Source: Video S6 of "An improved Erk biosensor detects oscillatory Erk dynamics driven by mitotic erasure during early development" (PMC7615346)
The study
The authors built modErk-KTR, an Erk activity reporter redesigned to reduce its response to the cell cycle kinase Cdk1, and use it to follow Fgf/Erk signalling in living zebrafish and Drosophila embryos.

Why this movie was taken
It belongs to the part that tracks single cells to ask how differences in Erk signalling between cells arise. Transgenic ubiP:modErk-KTR-Clover zebrafish embryos were injected at the one-cell stage with H2B-mScarlet-I mRNA (nuclei/chromatin), and the lateral blastula margin (presumptive mesendoderm) was imaged by confocal from about 4.6 h post fertilization. No drug treatment is mentioned. The reporter is mainly nuclear when Erk activity is low and mainly cytoplasmic when it is high; it cannot be read while the nuclear envelope is broken down. Panels, left to right: merge (apparently KTR green, H2B magenta), KTR alone in grey, H2B alone in grey. Printed clock 0 to 24 min, 25 frames, about 1 min apart. No scale bar visible.

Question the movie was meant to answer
How is the Erk reporter distributed between nucleus and cytoplasm over time in a single cell followed through the cell cycle, and does this change?

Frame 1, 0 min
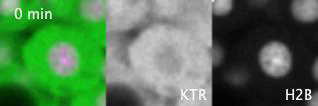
The cell at the centre is a blastomere at the embryo's lateral margin, probably a mesendoderm progenitor, and its Erk pathway appears to be on. In this tissue, Fgf ligands made at the margin bind receptors on nearby cells and drive Ras, Raf, Mek and then Erk; active Erk enters the nucleus and promotes mesendodermal gene expression. modErk-KTR reports the balance of kinase and phosphatase activity: when Erk phosphorylates it, export outpaces import and the reporter leaves the nucleus; when dephosphorylated, it returns.

Here the nucleus holds less KTR than the surrounding cytoplasm, though it is not empty, which fits substantial Erk activity. Cdk1 could also push a KTR outward before mitosis, but this version was built to resist that. H2B fills a smooth, rounded nucleus with mottled chromatin and one brighter patch, so the cell is in interphase, perhaps late, with no separate chromosomes visible. The nuclear boundary looks intact, so the reporter can be read.

Blastula cells still divide quickly, and mitosis breaks down the nuclear envelope, mixing the reporter. The experiment asks whether Erk activity persists through division or has to be rebuilt in the daughters, which could make neighbours differ simply by cell cycle phase.

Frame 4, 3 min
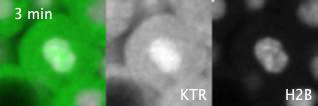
The cell appears to be shutting off Erk signalling as it enters mitosis. KTR is still depleted from the nucleus at 1 min, evens out with the cytoplasm by 2 min and is strongly concentrated in the nucleus by 3 min, while the cytoplasm dims. Envelope breakdown alone would only level the two pools, so accumulation above cytoplasmic levels implies active import into a still largely closed nucleus, probably because phosphatases strip the reporter once Erk input falls.

Over the same minutes the chromatin becomes coarser, the nucleus turns lobed and the cell rounds up, which fits prophase. Cdk1 phosphorylation of the reporter would push it outward, so it does not explain this shift. Cdk1 might instead dampen the pathway upstream of Erk, as reported in other cells. Reduced nuclear export or KTR sticking to chromatin remain possible. Neighbours show no matching jump, which favours a cell-autonomous change over loss of Fgf across the margin.

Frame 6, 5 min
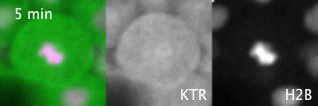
The cell has broken down its nuclear envelope and is gathering its chromosomes at the spindle equator, so the reporter no longer measures Erk activity. The nuclear KTR pool disperses within one minute, between 3 and 4 min, and by 5 min KTR is almost even throughout the cell. Such rapid loss fits free diffusion once Cdk1 and other mitotic kinases have dismantled the pores and lamina; it should not be read as Erk switching back on. KTR does not stay on the chromosomes, which weakens the idea that chromatin binding caused the earlier nuclear peak. The faint central enrichment that remains is probably soluble protein in the spindle region, where yolk granules and membranes are sparse.

H2B compacts into a curved mass at 4 min and a short bar by 5 min, consistent with prometaphase approaching metaphase. The cell is also rounder, probably through cortical tension and osmotic pressure, while neighbouring nuclei remain in interphase.

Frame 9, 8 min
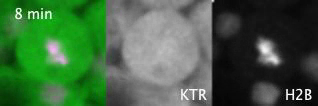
The cell is holding its chromosomes near the spindle equator, probably while the last kinetochores attach and Cdk1-cyclin B stays high enough to delay sister separation. H2B forms its straightest, most plate-like bar at 6 min, then becomes lumpy and uneven at 7 and 8 min. The two lobes lie along the length of the plate and remain joined, so they are not two sister sets moving toward opposite poles, and anaphase is not yet evident. Spindle rocking or tilting, or chromosomes still adjusting their position, could produce this shape; the dimming of H2B probably reflects the plate shifting relative to the optical section rather than decondensation.

KTR stays nearly uniform, with the same faint central enrichment, as expected while no envelope separates two compartments. Erk activity therefore remains unreadable, and the prophase shutdown can be tested only once the daughters rebuild nuclei. The cell stays round, consistent with sustained mitotic cortical tension.

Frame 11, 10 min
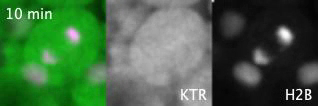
The cell has entered anaphase and is pulling its sister chromosomes toward opposite poles. H2B is still one mass at 9 min, broader than the earlier plate and perhaps just beginning to split. By 10 min it forms two well-separated sets, displaced perpendicular to the plate, which supports the earlier reading of the lobes as plate irregularities. Such an abrupt switch fits APC/C-driven destruction of securin, freeing separase to cut cohesin, while cyclin B loss lowers Cdk1 activity. Faint H2B tails between the sets are probably trailing chromosome arms. One set looks dimmer, more likely because the spindle is tilted through the optical section than because DNA is shared unequally.

The cell body lengthens along the spindle axis, as expected when the spindle elongates, but no clear furrow is visible. KTR remains nearly even and shows no enrichment around either chromosome set, so import-competent nuclei have not visibly re-formed and Erk activity still cannot be read.

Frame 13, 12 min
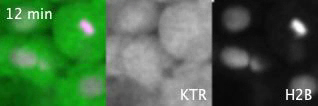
The cell is dividing its cytoplasm between two daughters, while their chromosomes remain condensed. By 11 min the long anaphase body has pinched into two rounded KTR-filled bodies, and by 12 min a dark cleft separates most of their facing surfaces. Furrowing at right angles to the spindle axis within one to two minutes fits a RhoA-driven actomyosin ring, positioned by the spindle midzone once Cdk1 activity falls. A thin bridge may still join the daughters, so this does not show abscission.

In the sharper daughter, H2B is a tight bar lying toward the far side of the cell, typical of late anaphase to early telophase. Its sister's dimmer H2B now lies against an interphase neighbour's nucleus, and that nucleus overlaps the sister's KTR-filled body, so the two cells probably lie at slightly different depths. The sister's signals are therefore less certain here, and the sharper daughter is the better one to read.

KTR shows no more than the slight excess of the metaphase spindle region around the clear chromatin bar. Import-competent nuclei are not yet evident, so Erk activity remains unreadable.

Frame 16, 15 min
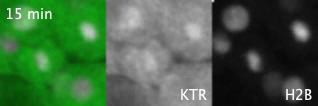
Both daughters are rebuilding import-competent nuclei and filling them with KTR, so they appear to begin interphase with Erk activity low. In the sharper daughter nuclear KTR is about 1.1 times cytoplasmic at 13 min, traces the chromatin bar at 14 min and reaches nearly 1.3 times in a rounder nucleus by 15 min; its sister follows about a minute later and more weakly, at nearly 1.2 times. In the sharper daughter H2B dims and broadens meanwhile, as expected when chromatin decondenses and nuclei swell with imported protein. H2B was brightest before KTR appeared there, which argues against channel bleed-through, and KTR did not coat the metaphase chromosomes.

Falling Cdk1 activity and phosphatases probably permit envelope and pore reassembly. Import may recover before export, so this first peak could exaggerate how low Erk is; its persistence will be the test.

An interphase neighbour beside the pair also holds nuclear KTR, whereas another does not, so low Erk is not unique to new daughters.

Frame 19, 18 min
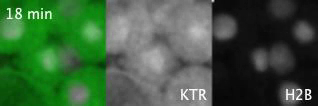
Both daughters are enlarging their new nuclei and keeping KTR inside them, which suggests that Erk activity stays low into early interphase rather than resuming as soon as the envelope closes. From 15 to 18 min their H2B dims and spreads over a rounder area, about half as large again in the sharper daughter, as chromatin decondenses and import swells the nuclei. KTR remains about 1.2 times cytoplasmic levels in both, some four minutes after it first appeared. This persistence makes a brief lag in export a weaker explanation, though slow maturation of export could still contribute.

In the sharper daughter the KTR peak softens slightly as the nucleus grows. The interphase neighbour that also holds nuclear KTR softens as much over the same minutes, so focus or fading is the simplest explanation, with dilution into a larger nucleus possible. No inversion to cytoplasmic KTR is visible, so Erk has not clearly switched back on.

The neighbour on the far side of the pair keeps its interphase nucleus at or below cytoplasmic KTR. Cells sharing nearby surroundings thus differ in reporter state, which could reflect recent division as well as local Fgf. The large faint nucleus now beside the sister lies over a dark gap between cells, probably at another depth, so its low KTR says little about Erk.

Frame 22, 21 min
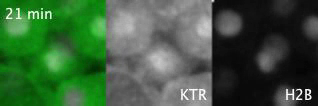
Both daughters are keeping Erk activity low as they move further into interphase. KTR remains clearly nuclear in each at 21 min, about seven minutes after it first appeared there, with no sign of a shift to the cytoplasm. The sharper daughter holds a steady nuclear excess of roughly 1.2 times as it drifts out of view, so the slight softening by 18 min was not the first export; in the sister the excess rises a little between 18 and 21 min. A delay in export after envelope closure now explains the signal less well. More likely Fgf input has not yet rebuilt enough active Erk to outpace phosphatases, perhaps because receptors or upstream components need time to recover.

The sister's H2B rounds up from an elongated bar, consistent with continuing nuclear expansion.

Neighbours keep their own states: one interphase nucleus still holds KTR, while another nearby does not. The KTR-holding neighbour's nucleus has well over one and a half times the area of the daughters' and has scarcely changed size since 13 min, so this cell is not as freshly born as they are. Division could therefore create differences between neighbours, but it need not explain all of them.

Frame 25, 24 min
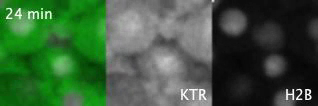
The tracked daughter is still in a low-Erk state at the end of the movie, about ten minutes after KTR first entered its new nucleus. Its H2B settles into a smooth round nucleus by 24 min, as expected of early interphase, while KTR stays nuclear: brightest at 22 min, then dimmer and patchier at 23 and 24 min. The cytoplasm dims in step, and the nucleus keeps about 1.3 times its level throughout, so this fading is better explained by focus than by a first rise in export. KTR contrast also dips slightly in the interphase neighbour that had held nuclear KTR, and no inversion to the cytoplasm occurs. The other daughter has largely left view and cannot be used to confirm this.

A nearby interphase nucleus stays KTR-poor while it remains in view, so Erk signalling has not failed across the margin. Together, the sequence supports Erk activity being lost at mitotic entry and not rebuilt within the first ten minutes of interphase, so asynchronous divisions would make neighbours differ. Recovery itself is not shown, and one lineage without Fgf or Mek inhibition cannot identify the step at which signalling is blocked.

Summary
At the blastula margin, Fgf activates Erk through Ras, Raf and Mek. Active Erk phosphorylates modErk-KTR and drives it out of the nucleus, while phosphatases let it return. At 0-1 min the tracked interphase cell has a KTR-poor nucleus, about 0.8 of the cytoplasm, consistent with active Erk. KTR evens out at 2 min and concentrates in the nucleus at 3 min as chromatin condenses, so Erk activity probably falls in prophase. The nuclear pool disperses by 4 min as the envelope breaks down, and the reporter is unreadable while chromosomes align (5-8 min). Sisters are separated by 10 min, and the cytoplasm cleaves at 11-12 min. KTR gathers on one daughter's chromatin at 14 min and is nuclear in both by 15 min as import resumes. It stays nuclear in the daughter followed to 24 min, at about 1.3 times the cytoplasm, while at least one interphase neighbour is KTR-poor. Mitosis thus appears to reset Erk signalling, leaving newborn cells temporarily low despite dividing in an Fgf-active tissue.

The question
KTR distribution does change through division: cytoplasm-biased in interphase (0-1 min), nuclear just before envelope breakdown (3 min), nearly uniform in mitosis (4 to about 12 min), then nuclear in both daughters (15-21 min) and in the one still followed at 24 min. The movie shows this sequence clearly but answers the question only partly. It ends before KTR leaves a daughter nucleus, so neither recovery nor its timing is seen; the dimming at 23-24 min affects nucleus and cytoplasm alike and is not export. Erk activity between 4 and about 13 min is unknown. This is one cell without Mek or Fgf inhibition, so the link from KTR position to Erk loss is inferred.

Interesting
1. KTR goes from depleted to enriched in the nucleus within about two minutes, before the nuclear pool disperses. This could mean Cdk1 blocks the pathway upstream while phosphatases act quickly, or that nuclear export falters in prophase. A Drosophila embryo in another movie of this study shows the same brief nuclear peak before mitosis, yet its terminal nuclei exclude KTR again within about three minutes, so a long nuclear phase is not an unavoidable result of division. Confidence in the shift is high, in its cause moderate. Phospho-Erk staining of prophase cells and an export-only control reporter would separate these.

2. One interphase neighbour holds nuclear KTR while another does not. Its larger, steady nucleus suggests it did not divide as recently as the daughters, so it may be slow to recover, receive less Fgf, or inactivate Erk locally: in fixed embryos, Nodal induces the phosphatase Dusp4 in the two cell tiers nearest the yolk, where phospho-Erk is low [PMC5791662]. The difference is fairly clear, its cause uncertain. Tracking both back to their last mitosis, and measuring their distance from the yolk margin, would test this.

3. Low Erk lasts at least ten minutes after nuclei re-form, in cells that still divide fast. Fast-cycling cells might therefore spend less of each cycle signalling, and lengthening cycles could raise average Erk activity. This is speculative. Following whole cycles, and lengthening interphase experimentally, would test it.

